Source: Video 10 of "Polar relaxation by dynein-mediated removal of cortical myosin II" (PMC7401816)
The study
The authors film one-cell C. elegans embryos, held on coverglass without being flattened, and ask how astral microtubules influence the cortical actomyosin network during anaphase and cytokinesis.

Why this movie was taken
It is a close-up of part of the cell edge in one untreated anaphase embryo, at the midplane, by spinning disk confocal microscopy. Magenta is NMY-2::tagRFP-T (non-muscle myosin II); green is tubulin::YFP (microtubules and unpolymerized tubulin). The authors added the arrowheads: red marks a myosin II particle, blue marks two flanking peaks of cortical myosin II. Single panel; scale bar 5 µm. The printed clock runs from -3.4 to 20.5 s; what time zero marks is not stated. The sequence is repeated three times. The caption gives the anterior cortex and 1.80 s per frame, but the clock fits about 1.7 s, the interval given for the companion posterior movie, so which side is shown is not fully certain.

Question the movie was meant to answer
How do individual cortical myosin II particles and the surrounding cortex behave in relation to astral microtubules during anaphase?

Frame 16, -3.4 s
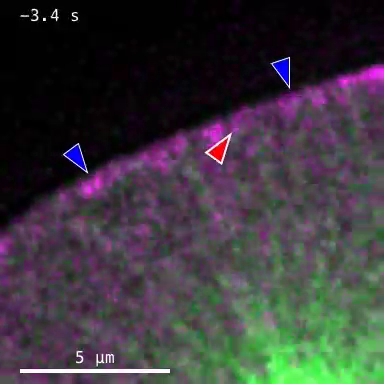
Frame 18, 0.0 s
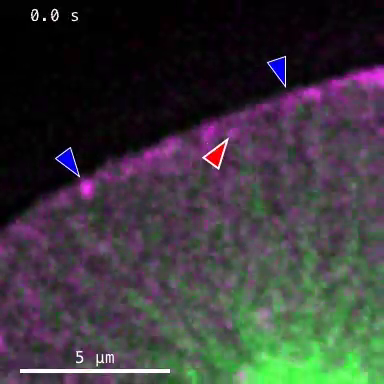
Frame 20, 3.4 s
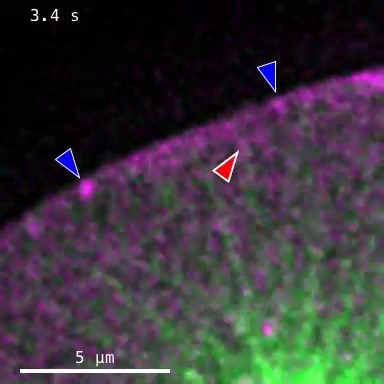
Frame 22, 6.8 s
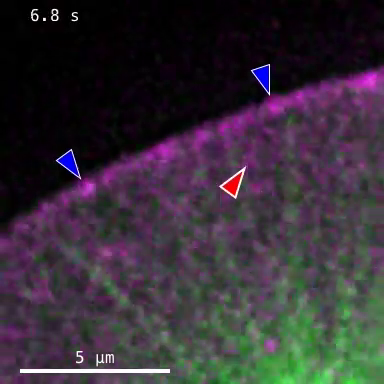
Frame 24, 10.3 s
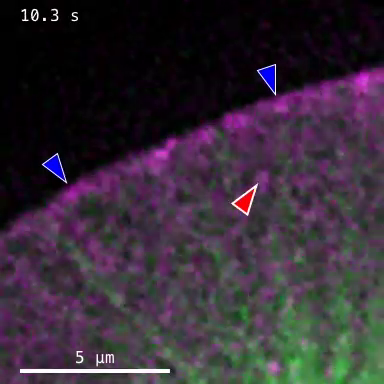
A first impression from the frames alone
A cortical myosin piece leaves inward without the surface bending, in interrupted steps and slowly. Seen: the marked particle is cortical at -1.7 s and goes inward by 1.7 s, at about 0.3 µm/s in its fastest step. It slides along the cortex by 3.4 s, then moves deeper with sideways swings to about 2 µm, while the outline stays smooth. Known: dynein pulls on astral microtubules in this embryo. Inference: a small myosin-containing piece is pulled out of the layer, and its slow, interrupted path may reflect drag from residual actin attachment, a swaying microtubule or track switching. No track is resolved, and the particle is near background at 6.8 and 12.0 s.

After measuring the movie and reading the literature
Myosin speck leaves the cell edge slowly
In one dividing worm embryo a faint speck of the motor protein myosin drifts about 2 µm inward from the cell edge, as the authors already report, but its apparent hesitations are no larger than measurement error and the smooth cell outline does not show that the membrane stayed behind.

During anaphase, dynein at the cell edge pulls on astral microtubules, and pieces of cortical myosin II are carried inward. The first reader saw one piece leave slowly, in interrupted steps, without the surface bending, and suggested drag, a swaying fibre or track switching.

The hesitations fail their test. Depth against time fits a straight line at 0.16 µm/s with 0.09 µm scatter. Synthetic spots of equal brightness in the same cytoplasm are located to only 0.09-0.14 µm. By 3.4 s the particle is already below the cortex, so 'slides along the cortex' is wrong. Speed does vary elsewhere: a bright particle in Video 3 goes 1.17, 0.98, 0.16, 0.0, 0.48 µm/s, and Fig 1B kymographs change slope.

The departure is real, for this one particle. In 4 of 8 frames the speck is not distinctive alone, but its path scores 3.84 and none of 150 frame shuffles exceeds 3.66; reversed order gives 2.53. It goes about 2.2 µm inward while the view drifts about 0.1 µm.

The outline is smooth within 0.03 µm at all 15 time points, but this says nothing about the membrane. In Video 6 membrane streaks rise inward while the outline deviates by no more than 0.08 µm. The paper counts both myosin-only and membrane-positive particles.

'No track is resolved' is too strong. Tubulin on the particle's line to the pole stands out in 2 of 8 frames and moderately in 3 more; in the other 3 (6.9-10.3 s) it does not. Fig 3E marks a fibre contact at departure.

The cause is inferred, not seen. The paper shows that nocodazole and dynein-pathway depletion stop such motion. My tracker found fast inward runs in 3 of 19 tracks in untreated Video 3 and 2 of 79 in dhc-1(RNAi) Video 4. Those two reach 0.23 µm/s, faster than this particle, so its speed alone does not point to dynein.

The source paper reports and plots this same event (Fig 3E-F); its anterior speeds reach down to about 0.2 µm/s. Redemann et al. 2010 describe faster, shorter-lived membrane invaginations pulled by the same machinery. I conclude: a slow example of the reported removal, about 75%. Drag and track switching remain untested. Many bright particles filmed below 0.5 s per frame with membrane and actin markers would decide.

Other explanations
1) Stop-and-go motion from residual actin attachment, fibre sway or track switching. Against: scatter 0.094 µm equals localisation error 0.09-0.14 µm; no actin, load or second track imaged. For: inward speed 0.16 against a reported mean ~0.7 µm/s; real pauses in V3 and Fig 1B. Real pauses in this particle ~15%; any specific cause <10%.
2) Particle rides the tip of a thin membrane tube. For: in V6 the outline deviates inward by no more than 0.08 µm in 11 of 11 frames while PH streaks rise from it (z 11.6 at frame 26 at the myosin-free one; the one at the myosin particle is seen by eye, weak by this score, peak elsewhere in most frames), so a smooth outline has no power against a tube. Against: the paper counts 20 myosin-only and 8 double-positive cytoplasmic particles. 20-30%.
3) Mark joins unrelated specks. Against: 0/150 shuffles. For: 4 of 8 frames weak alone; other cortical stretches score 3.5. Whole path ~10%; links at 6.9-8.6 s ~25%.
4) Drift or compression: view shift ~0.1 µm against ~2.2 µm; unlikely. First repeat badly compressed, not used.
5) Diffusion: reversed order scores low, but one particle only; ~10%.

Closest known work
PMC7401816 (source paper, opened): same event, same embryo, same conclusion; it does not discuss this particle's slow pace. PMC2924899 (Redemann et al. 2010, opened at passages): nearest other paper; membrane invaginations pulled to the centrosome by dynein-pathway force generators, also in untreated embryos (3.4 per embryo at the posterior, n = 5), mean length 2.3 µm, inward speed 0.91±0.66 µm/s, alternate growing and shrinking. Differs: membrane label, mostly weakened cortex, faster and usually shorter-lived (mean 2.5 s) than this 12 s track. Tse et al. 2011: known only through the source paper and its review file, not opened. Left as new: nothing established; only the slow constant pace of one particle, undiscussed in the paper.

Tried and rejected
First outline measurement was contaminated by the drawn arrowheads (spikes up to ~1 µm); redone between the blue marks. First shuffle script returned no output; rerun smaller. Angular tubulin sweep around the particle favours radial lines by construction; replaced by a same-radius comparison of pole-directed rays. First automatic tracks in V3/V4 were swamped by cortical specks and cut short; rerun deeper than 2 µm. Its V3-V4 contrast (3/19 against 2/79) is in the expected direction but small, one embryo each, with unequal detection. Synthetic-spot test run for the error estimate that was earlier only my guess. Searches returned no closer paper on pausing or drag.

